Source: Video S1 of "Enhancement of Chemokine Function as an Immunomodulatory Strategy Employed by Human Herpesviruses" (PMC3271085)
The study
The authors ask whether glycoprotein G (gG) of herpes simplex virus types 1 and 2 binds chemokines, the secreted proteins that guide leukocyte movement, and whether a soluble form of it (SgG) changes what chemokines do to cells, using binding, migration and signalling assays in culture and a mouse air pouch model.

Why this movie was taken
It is the chemokine-alone condition, for comparison with films in which SgG2 is dispensed with the chemokine or by itself. No viral protein is present here. Monocytes freshly isolated from the blood of healthy donors were plated on glass coated with poly-D-lysine and VCAM-1. CXCL12β (100 nM) is released from a micropipette at constant backpressure; the pipette is not in view in the first frame and is the long tapered object seen later. Single panel, transmitted-light DIC in greyscale, no fluorescent marker, 63× magnification, one frame every 10 s; the printed clock (min:s) runs from 00:00 to 36:20. No scale bar. One representative video of three.

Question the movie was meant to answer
How do monocytes behave when CXCL12β is released from a point source: do they move, and if so how many, how far and in what direction?

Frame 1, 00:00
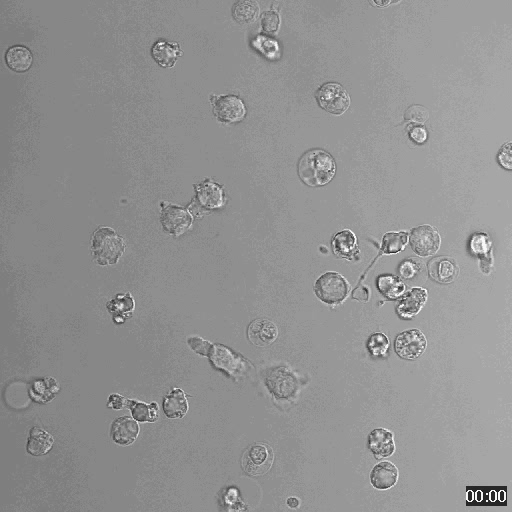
Human blood monocytes are resting on a surface that imitates inflamed endothelium: VCAM-1 engages their α4β1 integrin, while poly-D-lysine holds cells by charge alone, so attachment here need not mean integrin activation. Monocytes are known to sense CXCL12 through CXCR4, a Gi-coupled receptor whose Gβγ and PI3K signalling biases Rac-driven actin assembly toward the side with more ligand, while myosin II retracts the rear. CXCL12 signalling also raises α4β1 affinity, giving the protrusion traction. A pipette leaking CXCL12β should build a gradient that falls with distance, testing whether cells read its direction or merely become more motile.

The pipette is not yet in view, so this is the baseline. Most cells are round and show no front or rear, but the population is not uniform. Several have small ruffles or spikes, including a touching pair and a lone cell above it; one lower cell is elongated with a knob-like end, and another has spread a thin skirt, so some adhesion and polarity precede the stimulus. Vacuolated, blebbed and pale ballooned cells are probably damaged or dying and may never respond. One still frame cannot show who is already migrating, so later directionality must be judged against the pipette's position.

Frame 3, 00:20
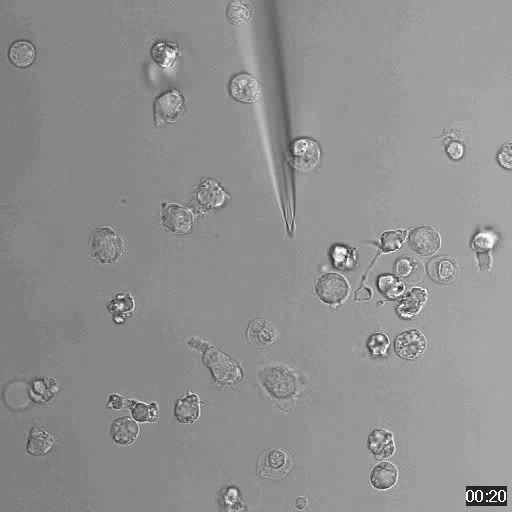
The monocytes are sorted here by how firmly they hold the substrate, not yet by chemotaxis. The pipette has arrived with its tip between the touching pair and the crowded cluster. Within the same 10 s, a smooth round cell and the ruffled lone cell shift in the same direction by about two and a half and two cell diameters; the smooth one ends at the edge of the shaft. Of two cells at the top, one probably became the bright body now floating out of focus beside the lone cell. Leukocytes crawl far more slowly, so the moving glass or the fluid it pushed probably swept them along; the lone cell's ruffles evidently did not mean firm anchorage. The touching pair and the spread cell below stayed put, consistent with stronger adhesion, though they may simply have met less force.

A spiky lower cell and a ballooned one were already drifting before the pipette appeared, so that motion cannot be credited to it. CXCL12β could diffuse tens of micrometres in seconds, but no cell has clearly turned toward the tip. Migration should be measured from these new positions.

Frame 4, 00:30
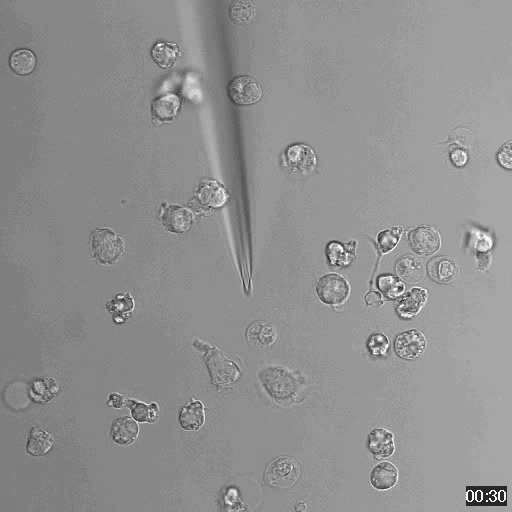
The chemokine source has been moved before any cell could plausibly have crawled toward it. The tip now sits just above the pale round cell and the two polarized cells below it, so these should meet the steepest part of a CXCL12β gradient that is still forming. Both polarized cells are remodelling: the elongated one has shortened its knob-like end, broadened its body and shows a thin margin on the side away from the knob, while the spread cell has drawn in part of its lower skirt but keeps ruffles on its right. Rac-driven protrusion and myosin II contraction could do this, but both were polarized beforehand, so it is not yet a response to CXCL12β.

Several rounded or ballooned cells slide slightly downward and to the right, wherever the tip lies, which suggests residual flow and weak attachment. The touching pair holds position although the shaft now overlies one member's edge, supporting firm adhesion.

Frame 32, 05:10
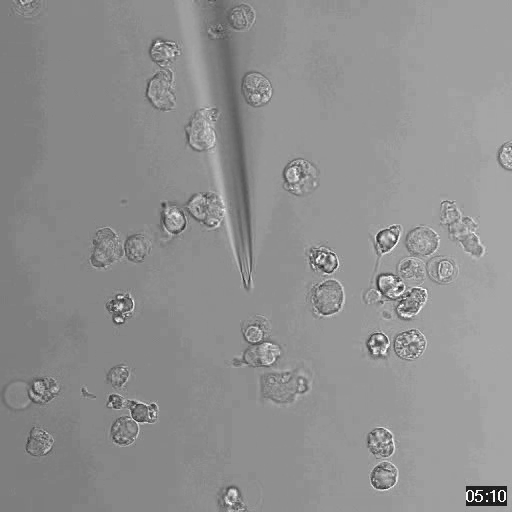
A few monocytes are now actively remodelling near the source, but there is no general recruitment yet. The elongated cell below the tip first stretches into several competing arms, then resolves them, reaches up toward the tip, and ends compact beneath the pale round cell with a short tail. It moved mostly sideways, with only a small net approach. This looks like a search for a dominant Rac-driven front, with myosin II pulling in the losers, and CXCR4 signalling could be biasing the choice. The dark ruffled cell beside the tip advances about one cell diameter toward it, then stalls, and its larger neighbour turns oval and ruffled. Along the shaft, a body once above focus has settled, elongated and moved tipward.

Smooth round cells travel farther, down and rightward, even away from the tip, so they are probably drifting. The first two cells moved against part of that drift, which favours crawling. The spread cell only ruffles in place, so proximity alone does not ensure migration.

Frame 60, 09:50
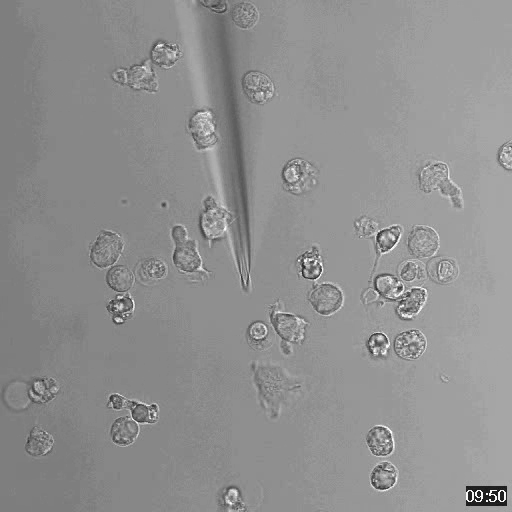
The system is moving from scattered protrusion to polarized approach, but only in a few monocytes near the source. The two cells left of the shaft now have a front facing the tip and a knob, probably a contracted uropod, behind. One closes in by about a cell diameter, the other by about half. The cell below the tip first moves away past the spread cell, swings wide and stretches toward another round cell, then shortens and pushes a ruffled front toward the tip. Perhaps CXCR4 signalling stabilizes well-placed Rac fronts while myosin II pulls in the others, making the route indirect.

The left pair advances with the rightward, downward drift that carries loose cells across the field, but its changing polarity favours crawling; the lower cell's final turn runs against it.

Other motile cells, including the elongated one far to the right, move or extend without approaching the tip, so basal motility or chemokinesis coexists with any chemotaxis. Most round cells hardly change, and the spread cell flattens in place.

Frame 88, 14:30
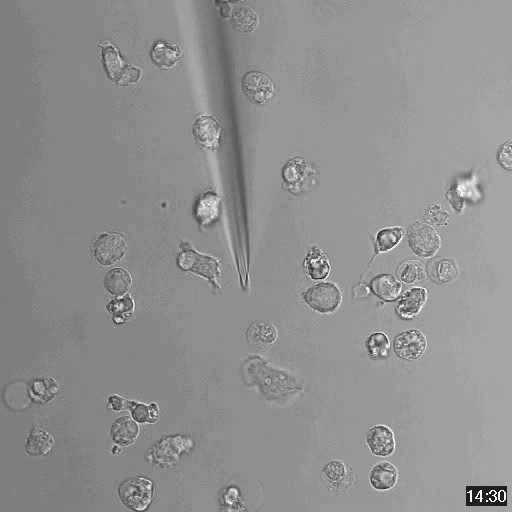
The clearest candidate for chemotaxis so far reaches the source but is torn away from it. The monocyte below the tip spreads, swings to the left with its tail trailing, and is against the pipette mouth by 13:00, moving upstream of the drift. By 13:10 it is a bright, out-of-focus body already travelling down and left, and by 13:30 it lands about five cell diameters away, beside a clump at lower left, where it flattens and ruffles. That speed rules out crawling; outflow from the mouth probably broke its hold. It is alive and re-adheres within seconds of landing, so sensing and motility should be intact.

Gradient sensing looks more widespread. The left cell swings its front round to face the tip and its knob to the rear, gaining about half a diameter. A round cell on the right grows a small bud toward the tip, then tapers that way, and the spread cell extends a lamella upward.

The shaft-side cell rounds and brightens, probably lifting off the glass; a distant cell does too, so proximity need not be the cause. A small ruffled body is carried round the right-hand cluster, probably by drift, and most cells stay round.

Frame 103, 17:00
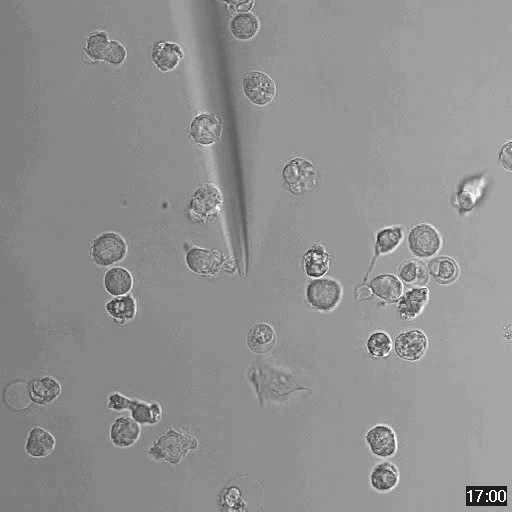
The best-placed monocyte, left of the tip, is now protruding toward the source, but its rear holds it back. Its body stretches away from the knob and a ruffled front gains roughly half a cell diameter, ending almost against the pipette. The knob itself barely moves, so the uropod is probably still anchored and myosin II has yet to release it. The front swings upward as the tip appears to shift up slightly, suggesting continued steering, although refocusing near 16:40 may exaggerate that shift.

My earlier reading that gradient sensing was becoming widespread now looks too strong: the right-hand round cell loses its tipward taper, and the spread cell draws in its upper lamella, leaving pointed corners. The two-lobed upper-left cell shortens and moves farther away, against the drift, so motility is not uniformly directed. The bright shaft-side cell stays in place and reappears broad and ruffled, so it never fully detached. Most round cells remain unpolarized; a few loose ones drift away.

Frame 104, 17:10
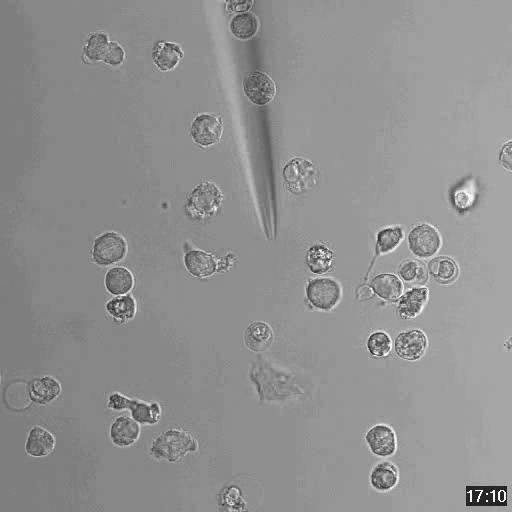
The chemokine source has jumped, so the monocytes now face a steering test. The tip moves up and to the right by about one and a half cell diameters in 10 s, far too fast for any cell to have responded by crawling, and the CXCL12β gradient should re-form around it within seconds to tens of seconds.

The left-hand monocyte that had almost touched the pipette is left more than a cell diameter behind. It is not dragged along, so its front was not stuck to the pipette. Its knob stays put, the body rounds slightly, and a narrower neck now joins it to the ruffled front, which tilts slightly upward. That could be early reorientation or ordinary ruffling; sustained turning would be needed to tell.

The small granular cell to the right, now closer to the source, loses its upper bud, and the spread cell below withdraws its pointed right edge. Both are probably spontaneous actin turnover. Most other cells hold position.

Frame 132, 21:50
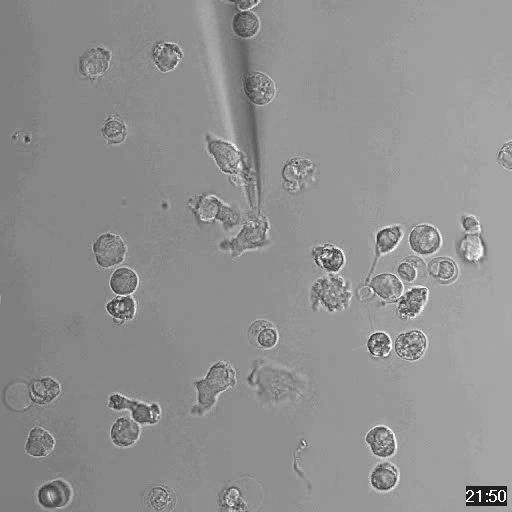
Directed migration is now convincing in several monocytes, and the steering test is passed. The source shifts again by 18:00, up and left by nearly a cell diameter, then stays. The left-hand monocyte first swings its ruffles down and right, then turns them toward the new tip; its knob thins to a tail, which comes forward only after 19:30, and it gains over a cell diameter to spread beneath the tip. Rear release, probably by myosin II, seems to have been limiting.

The round cell above it builds ruffles, moves them to its tip-facing side and elongates along the shaft, so I was too quick to doubt wider sensing: round cells can respond. The ruffled cell between them protrudes, rounds up, then protrudes tipward again with little net gain. The monocyte thrown off the mouth at 13:10, which had stayed almost in place since landing, now polarizes with a tail behind and crawls about two diameters from some seven diameters away. Its path lies within about 10° of the line to the tip and against the downward part of the drift still carrying loose cells, which suggests a long-range gradient.

One lower-right cell ruffles all round without advancing, and most right-hand cells stay put, so responsiveness remains uneven.

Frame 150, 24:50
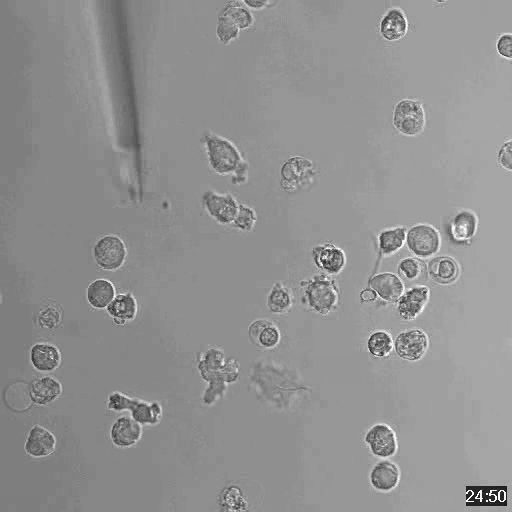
The chemotactic sequence ends at the source: the left-hand monocyte draws in its tail, rounds up against the pipette mouth by 22:50, then leaves the glass with it. It rises on the withdrawn tip from 23:20, is a bright, out-of-focus body there at 23:50, and still clings to it when the pipette dips back at 24:10–24:20, so it had stuck to the pipette; when the tip returns after 24:30 it is bare.

The pipette's return at 24:10 also sweeps a round cell that had stayed in place for over 20 minutes about four diameters aside, whereas the polarized pair nearby holds on. Round, unresponsive cells may therefore be resting on the charged surface with little integrin adhesion.

Before the tip lifts, its two neighbours converge. The middle cell advances rightward until it touches the tip cell, its knob trailing, and the upper cell sends a thin arm down toward the tip, then shortens it. After the tip jumps to their left, both keep fronts to the right or lower right and tails to the left. That suggests persistent polarity, though the new gradient has had only about 10 s to act. The cell that was thrown off at 13:10 sprouts competing lobes beside the flattened one, with little travel. A small round cell glides steadily down and right past the group, probably drifting.

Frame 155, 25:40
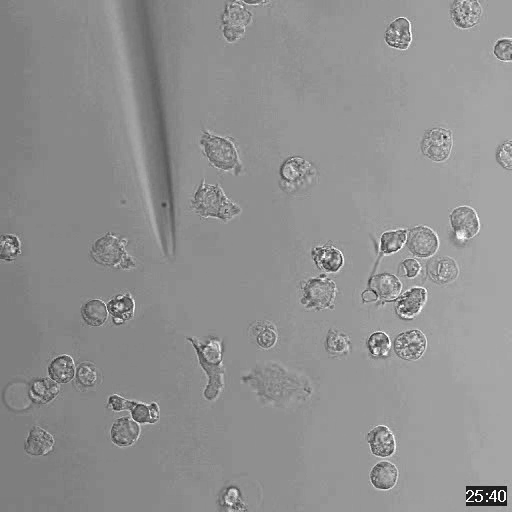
The repositioned source is rewriting monocyte polarity within tens of seconds. The smooth round cell left of the tip roughens by 25:00, ruffles at its edge by 25:10 and then gathers its protrusion on the tip-facing side, so an unpolarized cell can build a front almost at once, probably through CXCR4 biasing Rac-driven actin. The tip itself steps a little under one diameter at 25:40, too late to have shaped these fronts.

The middle cell of the former converging group reverses: its right lobe shrinks into a tail while a broad, spiky ruffle spreads on the left, toward the source. The upper cell also loses much of its lower-right lobe, but turns less clearly. The persistent polarity I suggested earlier was therefore, at least in the middle cell, only a short lag.

Below, the many-lobed cell, once thrown off the mouth, resolves into one body with a thin arm reaching up and left toward the tip and a knob behind, consistent with one front winning. These are changes of shape, with little travel yet. Loose cells still drift down and right, and most of the right-hand cluster does not respond.

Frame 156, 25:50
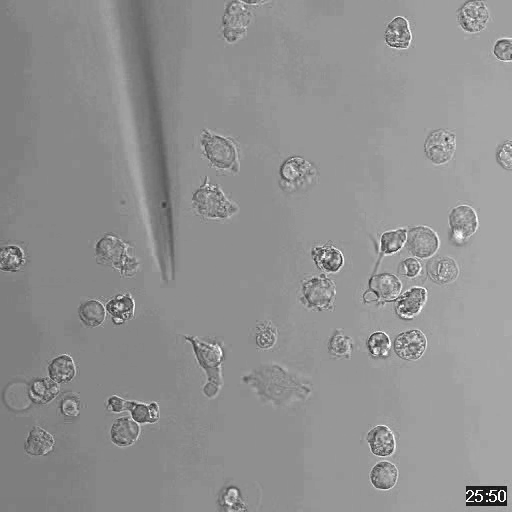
The left-hand monocyte keeps feeding its new front just as the source moves again, so this step sets up another steering test more than it shows a response. The tip drops by a little under a cell diameter in 10 s, nearer the long-armed cell below. The left-hand cell's ruffled lobe becomes bulkier at lower right and its rear edge follows slightly, an early sign that shape change is becoming travel. That lobe already pointed this way at 25:40, so the move did not create it; Rac-driven actin is probably still reinforcing it.

The long-armed cell extends its arm slightly up and left, while its rear narrows to a neck with a rounder knob, consistent with myosin II contracting the uropod. The two cells right of the shaft shorten their right-hand tails a little without advancing.

One small round cell on the left jumps about a cell diameter down and left, too fast for crawling and unlike the usual rightward drift; the moving pipette may have stirred the fluid.

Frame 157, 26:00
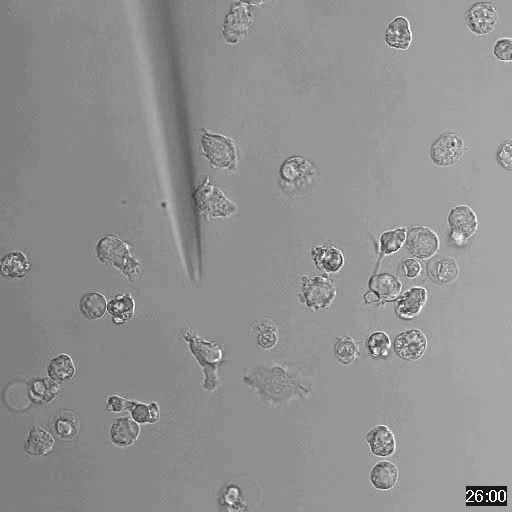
The source has jumped again, so any response still belongs mostly to the earlier gradient. The tip shifts right by a little under one cell diameter in 10 s, moving away from the left-hand monocyte and almost directly above the long-armed one. The long-armed cell advances its rear: the neck thickens and the round knob is partly absorbed, while small ruffles extend from the arm's end. Myosin II contraction with release of rear adhesions would explain this, but it began before the jump and the body has barely moved.

The left-hand cell draws its broad ruffle into a narrower lower-right lobe, with little travel. The shaft now reaches the edge of the middle cell, which stays put, as firm adhesion would predict; the upper cell shortens its lower-right corner slightly.

The small left-hand round cell moves farther down and left while other loose cells slide right, so local flow is uneven and my stirring explanation remains only a guess.

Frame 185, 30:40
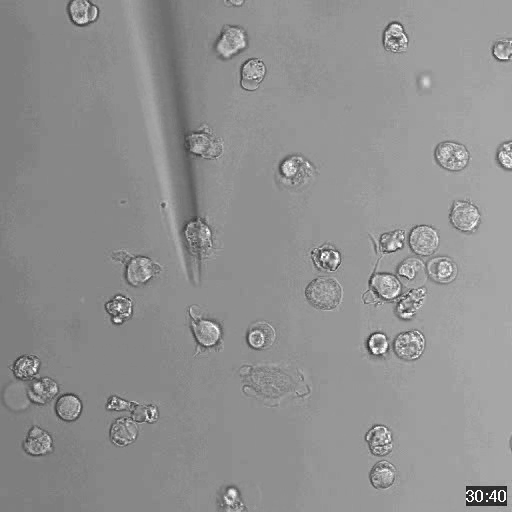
With the source still for more than four minutes, three monocytes show sustained responses to it, each differently. The middle cell resolves all-round ruffling into a tipward front and travels more than one diameter along the shaft. The left-hand cell first stalls, partly rounding and lifting until after 28:20, then re-spreads by about 29:10, points its front at the tip and gains nearly a diameter, leaving a tail behind. Its setback suggests weak adhesion limited it more than sensing did.

The long-armed cell, the one thrown off at 13:10, almost touches the mouth by 27:10–27:30, so it has regained about three and a half diameters since it landed. It then slips sideways past the tip, and at 28:20 it is bright and rounded about two diameters lower, a jump within 10 s and too fast for crawling. Outflow probably broke its hold a second time. It re-spreads and pushes ruffles upward again by 29:50, regaining ground against the drift, but ends rounded with a thin arm toward the tip.

The upper cell shifts only slightly toward the shaft, while a ruffled cell in the right-hand group becomes smooth. Loose round cells still drift past, mostly downward.

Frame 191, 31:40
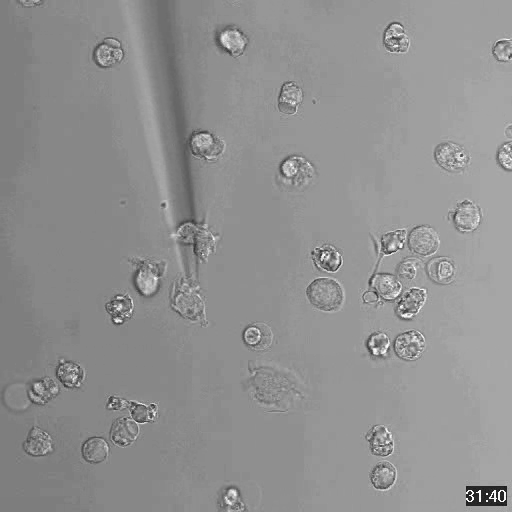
The monocyte that was probably blown off the source twice completes its third approach, in about a minute and against both the drift and any outflow. The long-armed cell spreads its thin arm into spiky ruffles by 31:00, stretches into a spindle by 31:10, then flattens as its body comes forward. By 31:40 it lies against the mouth with a short tail behind, a gain of slightly over one diameter. This order fits Rac-driven actin extending and anchoring the front before myosin II pulls in the rear, and repeated returns by one cell strengthen the case that CXCL12β guides it.

Near the source, direction is not uniform. The middle cell pushes a spiky lobe sideways across the shaft by 31:30, away from a direct path to the mouth. The left-hand cell ruffles along its upper side while its brighter rear swings down and probably lifts, with little net advance. The upper cell loses ruffles and rounds. Smooth cells still drift down and right, and most of the right-hand cluster stays put.

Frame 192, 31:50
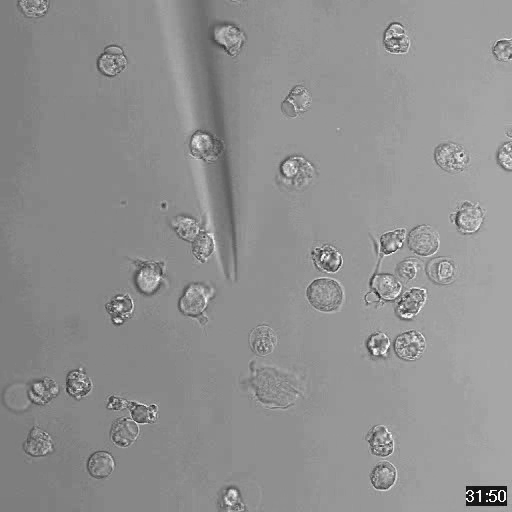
The source has jumped again, and the monocytes that were against the pipette collapse their fronts within 10 s. The tip moves right by a little over one cell diameter. The long-armed cell is left behind on the glass, unlike the one carried off around 23:50, and contracts from a flat, spiky sheet into a bright, compact body. It keeps its tail and a small ruffled lobe at upper right, roughly toward the new tip. The middle cell's sideways lobe loses its spikes and rounds up, so the cell now shows two smooth bodies joined at a narrow contact. They are probably two lobes of one cell, since a single body sprouted that lobe from about 31:20 and no other cell arrived.

Myosin II contraction after loss of the local CXCL12β peak could explain this, but so could mechanical disturbance by the passing pipette. The left-hand cell trims its upper-right ruffles without advancing. The upper cell holds position with the shaft across it, and most of the right-hand cluster is unchanged.

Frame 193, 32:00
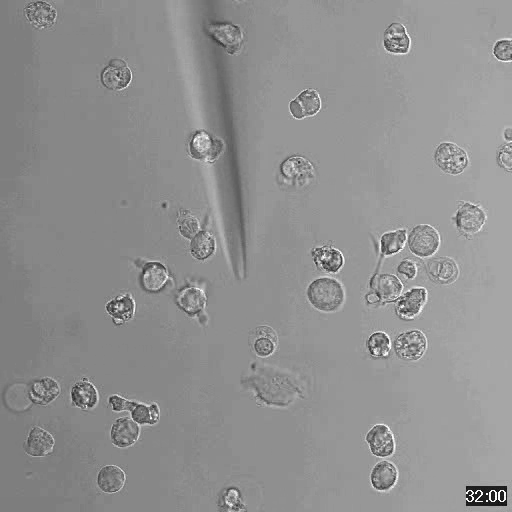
The monocytes near the source have still not re-formed fronts toward it, and the tip shifts right again by about a third of a cell diameter. The long-armed cell loses its upper-right lobe and rounds over its retained tail, with only faint ruffles on top, so the tipward lobe I noted was not sustained. Lost actin assembly after the CXCL12β peak moved could explain this, though a focus change makes many cells look smoother and sharper.

The left-hand cell shifts right by about a fifth of a diameter, with a knob behind at upper left and a small protrusion on the right; this fits slight tipward progress, but the drift runs partly that way too. In the two-lobed middle cell, the upper lobe ruffles on the side away from the tip while the lower rounds up. The lobes look almost like separate cells, but the narrow contact persists and their common origin favours one cell caught between two competing ends.

Loose round cells slide down and right by up to half a diameter, while most of the right-hand cluster stays put.

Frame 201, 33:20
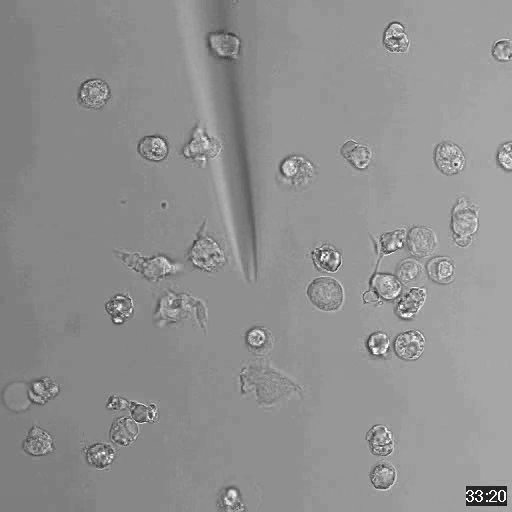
The monocytes near the source regain adhesion and polarity during over a minute of nearly stationary release, but only one clearly advances. The two lobes of the middle cell merge by 32:20 into one flattened, ruffled cell, which then broadens on the lower, tip-facing side and draws its rear into a thin tail, gaining roughly half a diameter. Cortical flow and myosin II probably drew the upper lobe in, leaving a single front.

The left-hand cell flattens into a wedge with a thin front toward the tip and a long ruffled tail, with little net travel. The long-armed cell first pushes spikes and then a broad front up between its two neighbours by 32:50, well off the line to the tip. Around 33:00–33:10 its body brightens and swings back down, probably lifting, and it respreads leftward, away from the tip, leaving a curved tail on the tip side. Rapid shape recovery therefore does not guarantee correct steering, even close by; its earlier polarity, contact with its neighbours or local flow may override the gradient.

The shaft-side cell ruffles in several directions without moving. A far-right cell elongates with a knob below, not aimed at the tip. Smooth round cells drift up to three diameters down and right.

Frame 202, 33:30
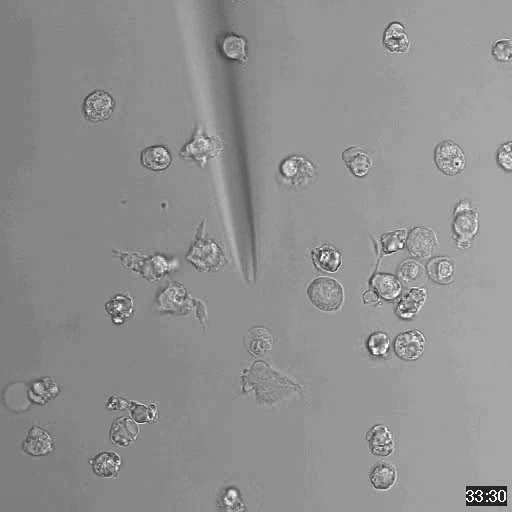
With the source still, the long-armed monocyte pulls in much of the sheet it had just spread away from the tip, so that misdirected protrusion was short-lived. Its body gathers into a thicker, ruffled mass, while the curved tail on the tip side stays in place, joined by a narrowing neck. Myosin II contraction with the tail still anchored would explain this, but the cell has not yet built a front toward the source.

The middle cell keeps its rear tail and becomes more angular, with a small corner on its lower, tip-facing side but hardly any travel. The left-hand cell holds its wedge shape, its blurred front still pointing tipward, perhaps lifted off the glass. The shaft-side cell shortens its upper lobe and widens sideways, again without choosing a direction. Smooth round cells slide down and right by up to about half a diameter, matching the drift, and most of the right-hand cluster does not respond.

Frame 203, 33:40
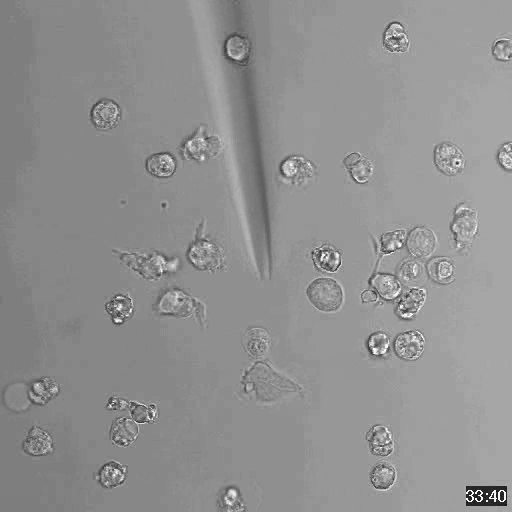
The source has stepped away again, by about half a cell diameter to the right, so the monocytes' shapes still mostly reflect the earlier gradient. The middle cell rounds its body but keeps spiky ruffles on its lower-right, tip-facing edge and its rear tail above, so polarity outlasts the step without visible travel. The left-hand cell compacts slightly behind its blurred tipward lobe, its long tail still anchored.

The long-armed cell draws in its upper ruffles and becomes a smoother oval. Its tip-side tail stays put but now joins the body more broadly, so the narrowing neck I described did not go on to release it. Myosin II contraction probably continues without a new front. The shaft-side cell retracts its lower spike and rounds out a lobe toward the shaft, perhaps a bleb or a ruffle.

Several round cells slide down and right by about a third of a diameter, including some far from the shaft, consistent with continuing drift.

